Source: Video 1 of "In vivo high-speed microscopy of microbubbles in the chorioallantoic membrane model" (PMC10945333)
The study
The authors inject Definity lipid-shelled microbubbles into the veins of living duck embryos cultured outside the shell, apply single focused ultrasound pulses to the chorioallantoic membrane (CAM), and film how bubbles and small blood vessels interact at different pressures and vessel sizes.

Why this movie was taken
It is the 1 MPa example at single-vessel scale, from a series covering several pressures and vessel diameters. It shows one blood vessel, stated to be 94 µm in diameter, containing red blood cells. Imaging is transmitted brightfield with a 40x water-immersion objective; there is no dye or fluorescent marker. Single panel, 10,000 frames per second (0.1 ms apart), 2 µs shutter. The printed clock runs from -4.9 to +15.2 ms. The ultrasound is one 5 ms pulse at about 1 MHz; zero on the clock appears to be its onset, though this is not stated for the movie. No scale bar is visible in the first and last frames.

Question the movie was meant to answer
What, if anything, changes inside the vessel, at its wall and in its blood flow before, during and after the pulse?

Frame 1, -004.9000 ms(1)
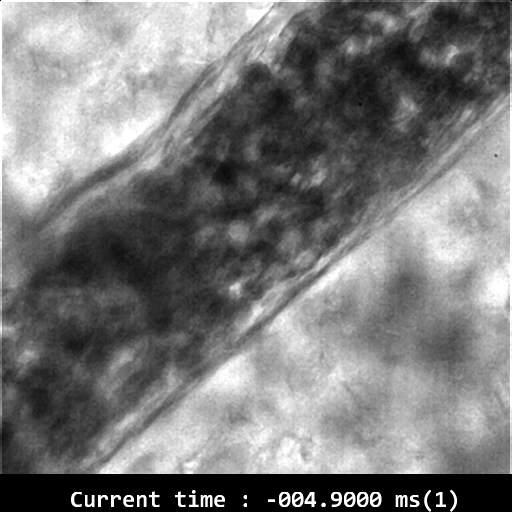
This vessel carries the duck embryo's blood through the chorioallantoic membrane, the extraembryonic sheet that serves as its lung inside the egg. Packed red cells fill the lumen and make it dark, because their haemoglobin absorbs the transmitted light. In birds these are nucleated, oval cells roughly 10 µm across, so at 94 µm wide the vessel holds many overlapping layers, and only a few cell-sized outlines stand out; the paler patches are probably thinner spots or plasma gaps in the column. Along both sides, fine parallel strands mark the wall, endothelium with its supporting layers, and the paler strip inside it probably includes cell-poor plasma. Whether this is an artery or a vein cannot be told here.

Definity bubbles, gas cores in a lipid shell, should be circulating among the cells. The coming 1 MPa pulse should make them expand and collapse, which in other vessels can push cells, strain the endothelium or open leaks.

About 5 ms before the presumed onset, the vessel looks intact: both wall lines are continuous and no red cells have visibly spilled into the surrounding tissue. I cannot identify a bubble; micrometre-sized ones could be hidden by the haemoglobin. Flow cannot be judged from one frame, so this is the structural baseline.

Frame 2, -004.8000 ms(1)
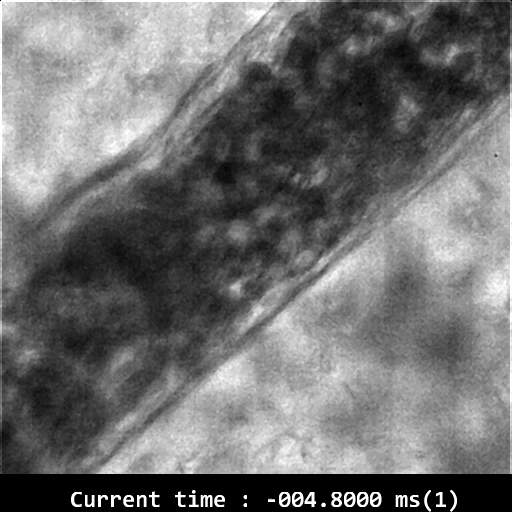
The vessel did not visibly change over this 0.1 ms. The same red cell outlines and pale gaps sit in almost the same places, and both walls keep their course, including the gentle bend on one side. The surrounding membrane looks slightly dimmer, but the dimming extends well beyond the vessel and nothing moves with it, so it is more likely a lighting fluctuation than leakage or a change in haemoglobin.

This near-stillness does not mean the blood has stopped. If cells here travel at about 1 mm/s, a plausible speed for a small embryonic vessel, they would advance only about 0.1 µm between frames, roughly a hundredth of a cell length. Flow will have to be read over many frames. The heartbeat and any active change in wall tone are also far too slow to show, so a sudden displacement of cells or wall later would point to an outside force, such as bubble activity, rather than the embryo's own physiology.

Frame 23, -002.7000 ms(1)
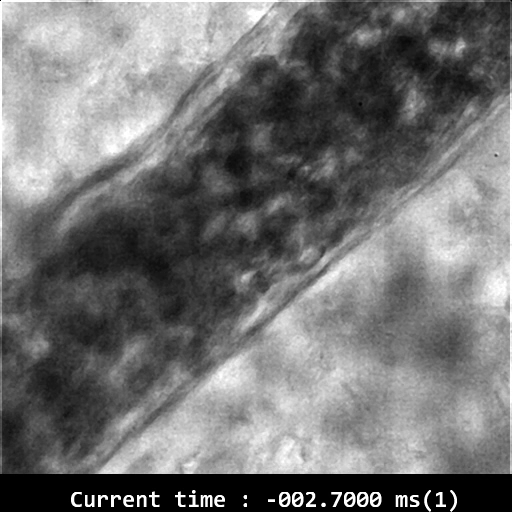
Blood is flowing before the presumed pulse onset. Recognisable red cell clusters and pale gaps have moved steadily along the vessel, all toward its upper-right end, while the walls stay in place. Scaled to the stated 94 µm diameter, they advanced roughly 3 to 7 µm in 2.1 ms, or about 1.5 to 3 mm/s. The 1 mm/s I assumed earlier was therefore too low.

The embryonic heart probably drives this flow, but 2 ms is too short to show a pulse of the heartbeat. A pale cell outline against one wall lagged a cluster farther in, as expected if the wall's drag slows the outer layers. Uneven speeds elsewhere could reflect cells at different depths. Small changes in the pattern as it travels probably come from cells sliding past or over one another and perhaps turning in shear.

I still see no identifiable bubble; the tiny dark dot in the lumen stays fixed while blood passes, so it is an imaging artefact. Both wall outlines remain continuous, with no visible spill of cells. This gives a flow baseline against which to judge the pulse.

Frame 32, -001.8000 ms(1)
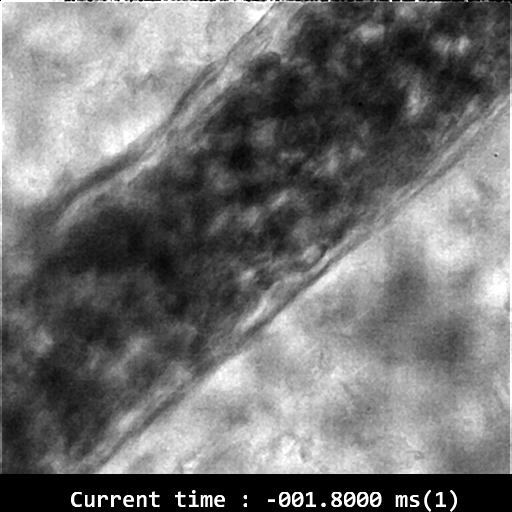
Blood keeps flowing steadily toward the same upper-right end of the vessel, with no sign of an outside force yet. Recognisable cells and gaps in mid-lumen advanced about 2 to 2.5 µm in 0.9 ms, or roughly 2 to 3 mm/s, in small steps without a jump or reversal. That matches the earlier estimate, so the embryo's circulation is a stable reference on this timescale. A pale patch near the lower wall moved only about half to two-thirds as far, which again fits slower outer layers, although depth may contribute.

Neighbouring cells largely keep their arrangement, so the column is carried along with little mixing. A round, very dark body in mid-lumen travels with them. At about 10 µm across it is far larger than a typical Definity bubble, so it is more likely a red cell, or several overlapping, than a bubble.

Both walls hold their position and spacing, and no cells appear outside them.

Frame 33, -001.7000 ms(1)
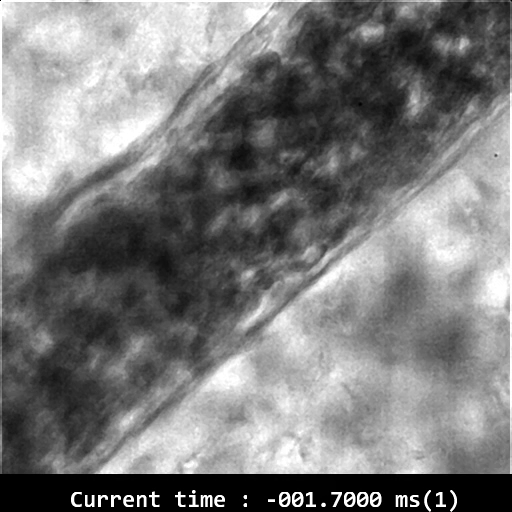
The vessel did not visibly change over this 0.1 ms. At the 2 to 3 mm/s measured earlier, red cells should advance only 0.2 to 0.3 µm, a few hundredths of a cell length, and the same clusters and plasma-pale gaps do sit almost where they were. The blood is therefore probably still flowing as before, with no sudden jump that would suggest an outside force.

Both walls keep their course and spacing, including the bend on the upper side. The membrane beside that bend looks brighter, but so does tissue on the far side of the vessel, and no wall strand or cell shifts with it. This is the reverse of the brief dimming seen near the start, which supports reading both as lighting flicker rather than fluid leaking out or red cells leaving the lumen. The pre-pulse baseline still holds, with no identifiable bubble.

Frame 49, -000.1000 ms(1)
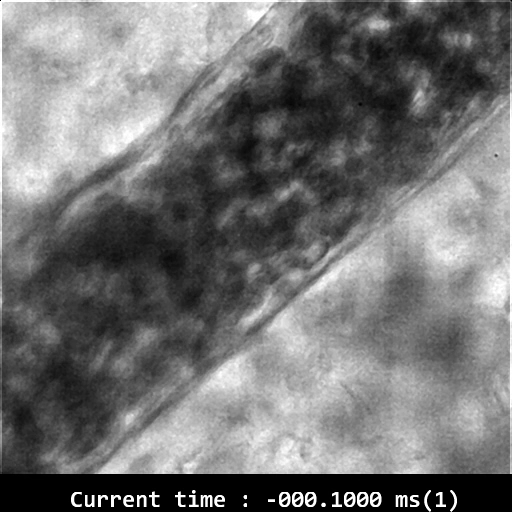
Blood is still moving steadily toward the same upper-right end, and the layers near the wall again lag behind the core. Mid-lumen clusters and plasma-pale gaps advanced about 4 to 5 µm in 1.6 ms, or 2.5 to 3 mm/s. A pale cell outline about 10 µm from the lower wall moved only about 2 µm. That lag fits viscous drag at the endothelium, though cell depth is unknown. One pale gap in mid-lumen dimmed as it travelled, probably because sheared red cells slid over it.

At this size and speed, viscosity dominates over inertia (Reynolds number below about 0.1, assuming ordinary blood viscosity). Blood pushed by an outside force should therefore largely return to its driven flow within about a millisecond of that force stopping, which is useful for judging any motion outlasting the pulse.

Both walls keep their spacing, with no visible cell spill, recoil or identifiable bubble. If zero marks onset, this is the final pre-pulse state: intact and flowing.

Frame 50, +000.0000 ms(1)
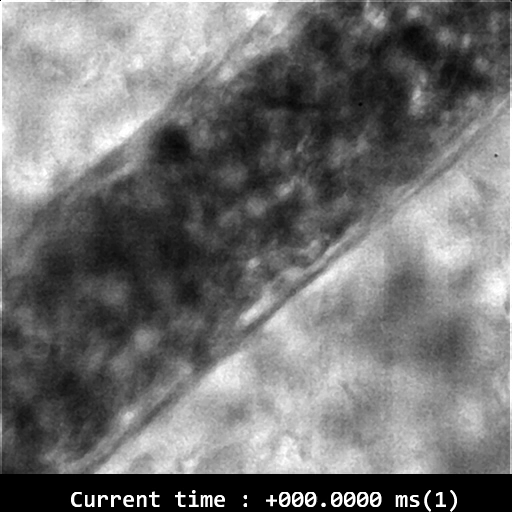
The blood and both walls have just been pushed by an outside force, which supports zero as the pulse onset. A dark, round body roughly 14 µm across now lies against the inner side of the upper wall. Flow at 2 to 3 mm/s carries cells only about 0.3 µm in 0.1 ms, so it cannot have drifted there. It is most likely one or more Definity bubbles driven to expand, perhaps merged, and dark because gas deflects light. The 2 µs exposure spans about two acoustic cycles, so its true size at any instant is unknown.

Beside it, the upper wall's bend has straightened outward by about 3 µm and the tissue just beyond it has moved too. The lower wall has shifted the same way, by 1 to 1.5 µm, carrying the cells next to it, so the vessel is being displaced sideways as well as locally stretched. Red cells and plasma gaps have abruptly rearranged across the upper half and mid-lumen. In the lower lumen, cells upstream of the body moved back by about 1 µm while those alongside and just downstream jumped ahead, roughly away from the body, as an expanding bubble would drive them. Wall strands and cell edges also look softer, so a small shift in depth may contribute. I see no clear spill of cells.

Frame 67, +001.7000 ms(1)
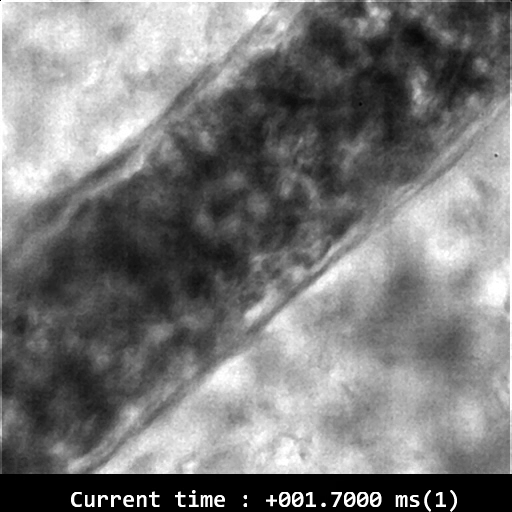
Blood briefly ran backward in the downstream part of the vessel, then resumed its course at little more than half speed. The dark body, probably Definity gas, is gone by 0.1 ms; flow would have carried it less than 1 µm, so it more likely collapsed, fragmented or moved out of view. Between 0.1 and 0.2 ms, cells well downstream moved about 1 µm upstream while those upstream of the site surged forward by 1.5 to 2 µm. Blood thus converged on the site, as expected where gas volume is lost. All layers were moving forward again by 0.3 ms, in a new arrangement that did not spring back. Dark ovals farther downstream persist, so they are probably red cells rather than bubbles.

From about 0.5 to 1.5 ms, layers throughout the lumen, including beside the lower wall, moved at 55 to 60% of their earlier speed, rising to about 70% by 1.7 ms. Since every layer slowed, tracking cells at another depth cannot explain it. Inertia should fade within a few tenths of a millisecond, so a changed pressure gradient, elastic storage in vessel walls or continuing ultrasound forces are likelier causes.

Both walls went farther at 0.1 ms: the lower by about 3 µm toward the lumen, the upper beside the site by about 5 µm outward. By 0.5 ms the lower wall was within about 0.5 µm of its start, but the upper wall stayed 2 to 3 µm outward with a shallower bend, and mottled cells now lie where pale wall strands and plasma were. Recovery there is therefore incomplete, probably viscous or permanent stretch. No break or cell spill is visible, though a small leak could go undetected.

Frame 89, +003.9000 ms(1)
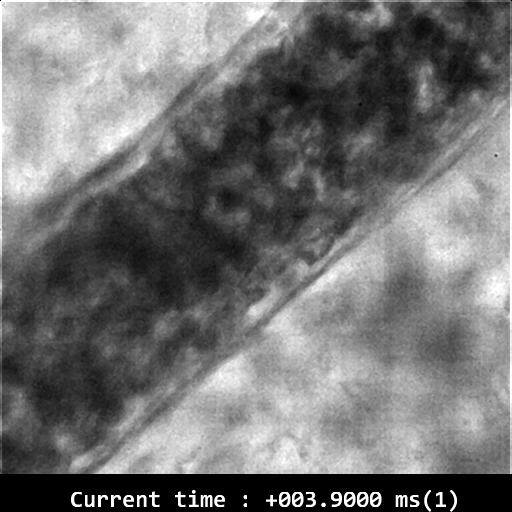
Blood is regaining speed through an unruptured vessel although the pulse should still be on. Red cell clusters and plasma gaps in mid-lumen drifted smoothly about 4 to 6 µm toward the same end in 2.2 ms, and a pale gap beside the lower wall moved about 2 µm. All layers sped up together, from about 70% of their pre-pulse speed near 1.7 ms to 85 to 90% by 3.9 ms. This keeps the wall-retarded profile and supports a slowdown of the whole column rather than a tracking error at one depth.

The slow return, over milliseconds, probably reflects pressure and stretched vessel walls re-equilibrating after the early event, since the blood's own inertia would fade far sooner. A weak ultrasound force on the column cannot be excluded, but a constant one would not by itself give this steady recovery while the pulse continues. The absence of new jumps fits gas that has fragmented or dissolved, though small bubbles could remain hidden.

An arched plasma gap gradually deformed as it travelled, as shear between neighbouring cells would produce. The upper wall beside the onset site remains 2 to 3 µm outward of its pre-pulse line, and the lower wall holds position. There is no renewed push or visible cell spill.

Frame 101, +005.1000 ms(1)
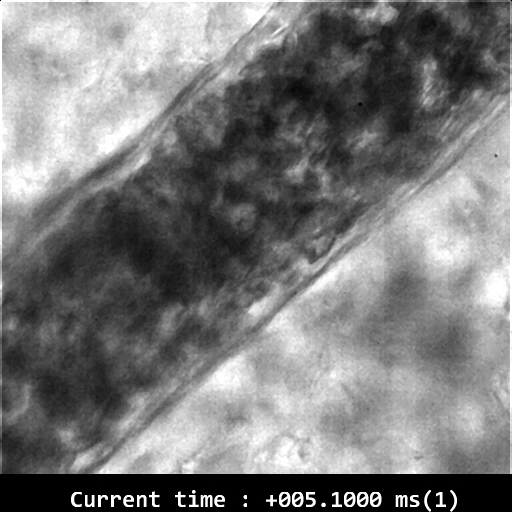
Blood flows on through the vessel as the stated 5 ms pulse ends, and switching off the ultrasound causes no visible jump or reversal. Mid-lumen red cell clusters and plasma gaps advanced roughly 2.5 to 3 µm in 1.2 ms, about 90% of the pre-pulse speed, while the pale outlines against the lower wall lagged. The column was already close to its old speed before the sound stopped, so recovery did not wait for the end of the pulse.

The one abrupt change comes at 5.0 ms, when cell edges, plasma gaps and wall strands regain the fine detail they lost at 0.0 ms. Tissue outside the vessel was slightly softened too, so this is not cells rearranging, and the lighting flicker that happens to brighten the field now does not restore detail when it recurs elsewhere. The same loss for about 5 ms from onset appears in recordings of other vessels in this series at higher pressures, so it tracks the sound itself. The membrane was probably displaced in depth by acoustic radiation force and relaxed when it stopped; direct disturbance of the light by the sound is an alternative. The blood and walls therefore were under some acoustic load to the end of the pulse, even with no large bubble in view.

The upper wall keeps its 2 to 3 µm outward offset beside the onset site, with no visible cell spill or identifiable bubble.

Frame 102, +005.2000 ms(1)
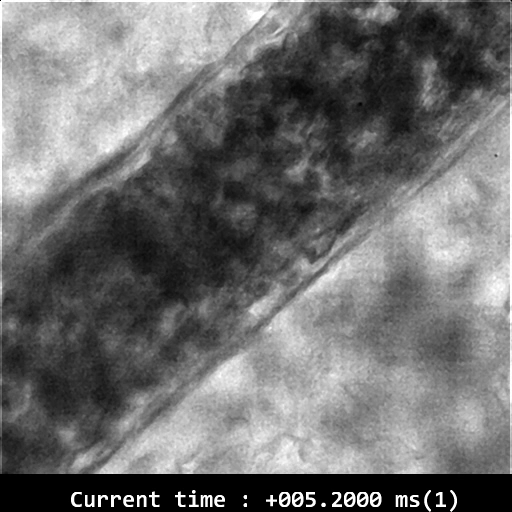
The vessel did not visibly change in the 0.1 ms after the stated end of the pulse. At 2 to 3 mm/s, red cells should advance only 0.2 to 0.3 µm, and the same clusters, plasma gaps and pale outlines against the lower wall sit almost where they were. The blood is therefore probably flowing as before, with no rebound. This fits a column that was not being held displaced along the vessel by ultrasound late in the pulse, since viscosity would otherwise let it move back promptly once the force stopped.

The upper wall keeps its shallow bend and the plasma-pale strip inside it. The tissue beyond it dims, but so does membrane on the far side, as in the earlier lighting flicker, so this is not evidence of leaked red cells.

The fine detail regained at the end of the pulse essentially holds in the walls and lumen despite the dimming, so it is a lasting return of focus or clarity. That fits the membrane having relaxed in depth once acoustic radiation force stopped. No bubble or cell spill is identifiable.

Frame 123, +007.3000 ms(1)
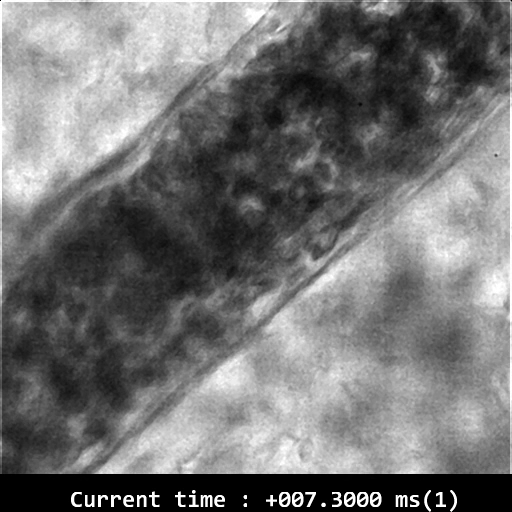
The embryo's circulation carries on as it did before the pulse, with no delayed slowing, reversal or jump in the 2 ms after the sound should have stopped. Mid-lumen clusters and plasma gaps advanced smoothly by about 4 to 5 µm, or 2 to 2.5 mm/s, while the pale outlines beside the lower wall moved only about 2 µm. The driving pressure and the wall-retarded flow therefore look unimpaired.

Individual red cells become easier to pick out in mid-lumen. One is a dark oval about 11 µm long edged by a plasma gap; just upstream, a ring with a pale centre emerges gradually. The ring is probably a red cell whose nucleus, lacking haemoglobin, transmits more light, exposed as overlying cells slid aside or as it turned in shear. A bubble is less likely, but sharper detail elsewhere means image quality may contribute.

Both walls keep their course and spacing, with no visible spasm, swelling or cell spill, although slower wall responses would not show yet.

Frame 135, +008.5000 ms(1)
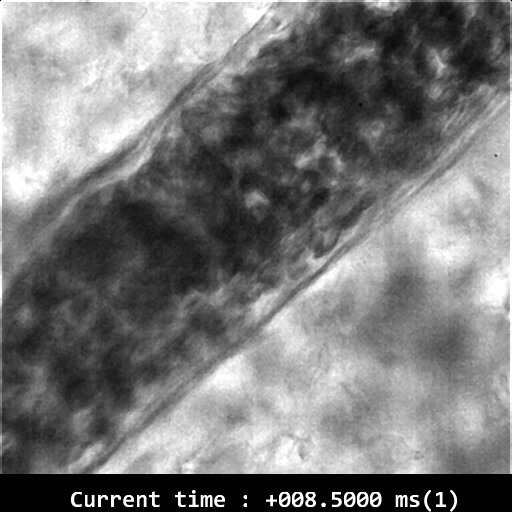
The blood keeps its normal flow 3.5 ms after the stated end of the pulse, so the early push has left no visible lasting resistance or blockage in this stretch. Mid-lumen red cells and plasma gaps slid about 2 to 3.5 µm in 1.2 ms, roughly 2 to 3 mm/s, while the pale outlines against the lower wall advanced only about 1 µm.

That speed difference keeps rearranging the column gently. One plasma gap widened from a thin arch into a broader pale patch as it travelled, and the oval cell downstream lost its crisp outline, probably as cells at other depths slid across. The ring described earlier moved with its neighbours and kept its pale centre, which fits a nucleated red cell. Its rim is now less complete, though, so a chance gap between overlapping cells remains possible.

Both walls keep their spacing and the upper bend, with no visible cell spill or identifiable bubble. Leakage of plasma alone would be invisible without a dye.

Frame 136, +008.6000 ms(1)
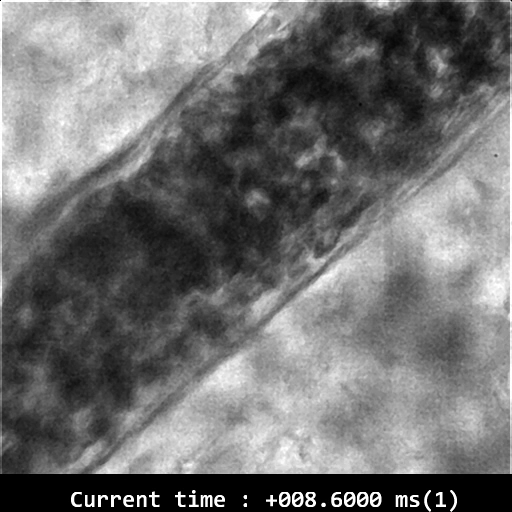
The vessel did not visibly change over this 0.1 ms. At 2 to 3 mm/s, red cells should move only 0.2 to 0.3 µm, and the mid-lumen plasma gaps and dark clusters sit almost where they were. The blood is therefore probably still flowing as before, with no sudden jump that would suggest a surviving bubble pushing on it.

The upper wall, where the probable gas body pushed at onset, keeps its shallower bend and the paler strip inside it. It still lies about 3 µm outward of its pre-pulse line, so its recovery remains partial but stable. The tissue beyond it dims, but so does the membrane on the far side, as in the earlier lighting flicker; leaked red cells would darken one place beside a wall. The outlines of the cells against the lower wall blur while their positions hold, more likely a loss of image detail than cells deforming.

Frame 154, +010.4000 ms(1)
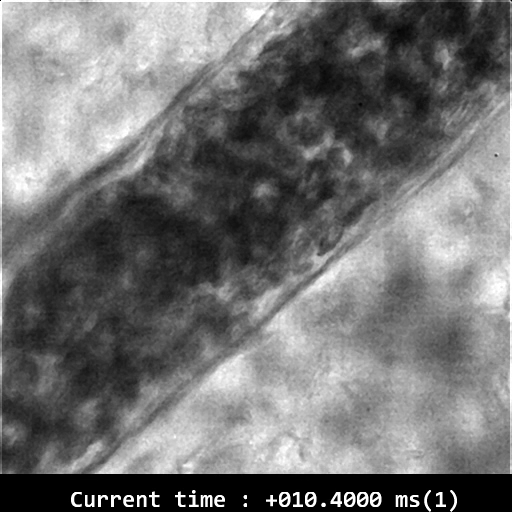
The embryo's blood is still flowing normally about 5 ms after the stated end of the pulse. Mid-lumen red cell clusters and plasma gaps advanced smoothly by roughly 4 to 5 µm in 1.8 ms, or 2.2 to 2.8 mm/s, while pale outlines against the lower wall moved only about 2 µm. Normal speed and wall drag argue against a clot or spasm restricting this stretch so far.

As layers at different depths slide past one another, they expose different cells. A rounded, dark-centred body bordered by a pale rim becomes clearer in mid-lumen, with smaller outlines emerging just downstream of the compact pale patch. These are probably overlapping red cells separated by plasma, although the final sharpening also affects tissue outside the vessel, so image quality contributes.

Neither wall shows new bulging, a break or escaping cells, and no bubble is identifiable. A later endothelial response cannot be excluded, since constriction or leakage may take seconds or longer.

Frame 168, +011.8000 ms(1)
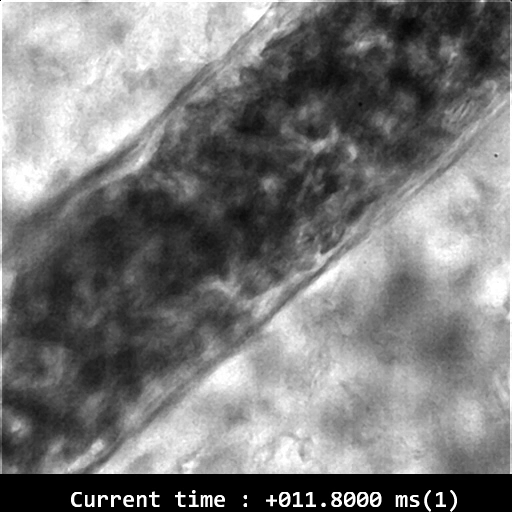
The embryo's blood keeps its normal flow nearly 7 ms after the stated end of the pulse, with nothing to suggest delayed obstruction. Mid-lumen red cell clusters and plasma gaps advanced smoothly by about 3.5 to 4 µm in 1.4 ms, roughly 2.5 to 2.8 mm/s, while pale outlines close to the lower wall moved only about half as far.

Shear between layers continues to change which cells are exposed. The dark-centred body in mid-lumen loses much of its pale rim, leaving an incomplete arc; this supports overlapping red cells with plasma between them rather than one stable object. Farther upstream, a broad pale patch gradually becomes a curved edge around a darker, rounded area roughly 10 to 15 µm across, probably another red cell or small cluster outlined by plasma.

Both walls keep their spacing and the upper bend, with no visible cell spill or identifiable bubble. The brighter membrane beyond the upper wall fits the earlier lighting flicker.

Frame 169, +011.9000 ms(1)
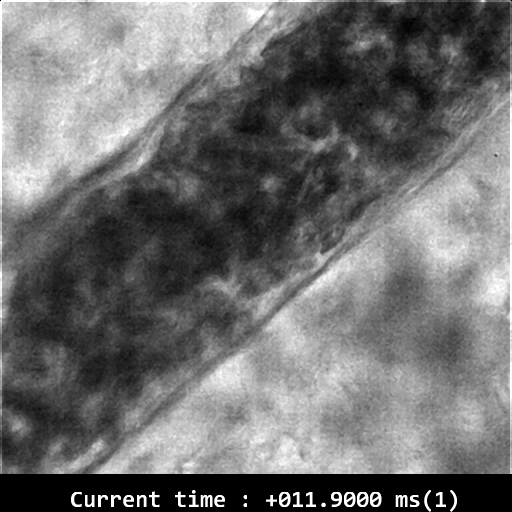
The vessel did not visibly change over this 0.1 ms. At 2.5 to 2.8 mm/s, red cells should advance only about 0.3 µm, and the mid-lumen clusters, the plasma-pale arc and the rounded body farther upstream sit almost where they were. The blood is therefore probably still flowing as before, with no sudden jump to suggest a surviving bubble or a late force on the column.

The upper wall keeps its shallower bend, its strands and the paler strip inside it, so its partial recovery from the push at onset still holds. The membrane beyond it dims, but tissue on the far side dims too and a fine grain appears across the whole field. That fits the earlier lighting flicker and changing image quality, whereas leaked red cells would make a local dark patch beside the wall. Those same effects probably explain the softer cell outlines, since neighbouring cells slide too little in 0.1 ms to cover one another.

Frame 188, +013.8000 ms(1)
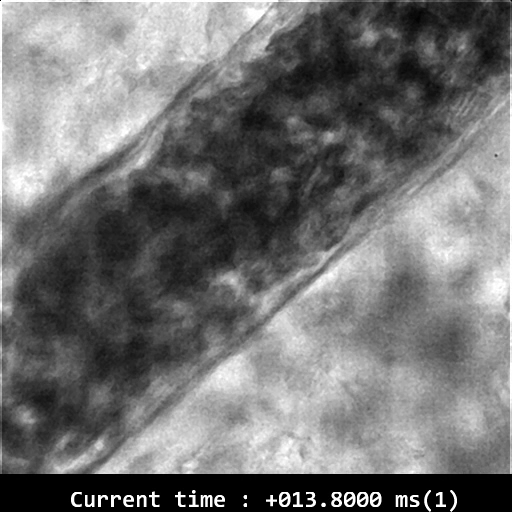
The embryo's blood keeps its normal, wall-retarded flow nearly 9 ms after the stated end of the pulse. Over 1.9 ms, pale plasma gaps and neighbouring red cells away from the walls moved smoothly about 5 to 6 µm downstream, or roughly 2.6 to 3 mm/s, while a gap close to the lower wall advanced only about 2 µm. That steep speed difference suggests the near-wall layer still slides freely rather than being jammed by clumped cells or a clot.

Shear continues to reshuffle the layers. The plasma-pale arc around the dark-centred body in mid-lumen broke into separate pale spots, further evidence that it was a temporary overlap of red cells rather than one object or a bubble. Upstream, the rounded dark area kept its pale edge as it drifted, so that grouping is holding together longer.

The upper wall keeps its bend, and neither wall shows a break or cell spill. Thin lines sharpening in the membrane beyond it do not move, so they are probably tissue borders rather than leakage.

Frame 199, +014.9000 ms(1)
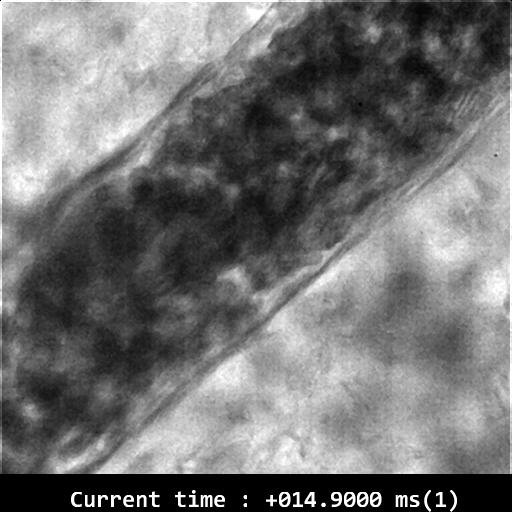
The embryo's blood is still flowing at its pre-pulse speed almost 10 ms after the stated end of the pulse, so the early push has left no sign of lasting resistance here. Over 1.1 ms, mid-lumen plasma gaps and the red cell clusters between them moved smoothly about 2.5 to 3.5 µm downstream, or roughly 2.3 to 3.2 mm/s. Pale streaks hugging the lower wall moved less than about 1 µm, consistent with drag at the endothelium, although some may belong to the wall itself.

Sliding layers keep exposing different cells. The compact pale patch in the lower half of the lumen took on a more angular outline as it travelled, and a gap upstream of it became a broader, curved pale area, probably as overlying red cells moved apart. The rounded dark area farther upstream remains recognisable beside its pale edge.

Both walls keep their course, including the upper bend, with no visible break, cell spill or identifiable bubble.

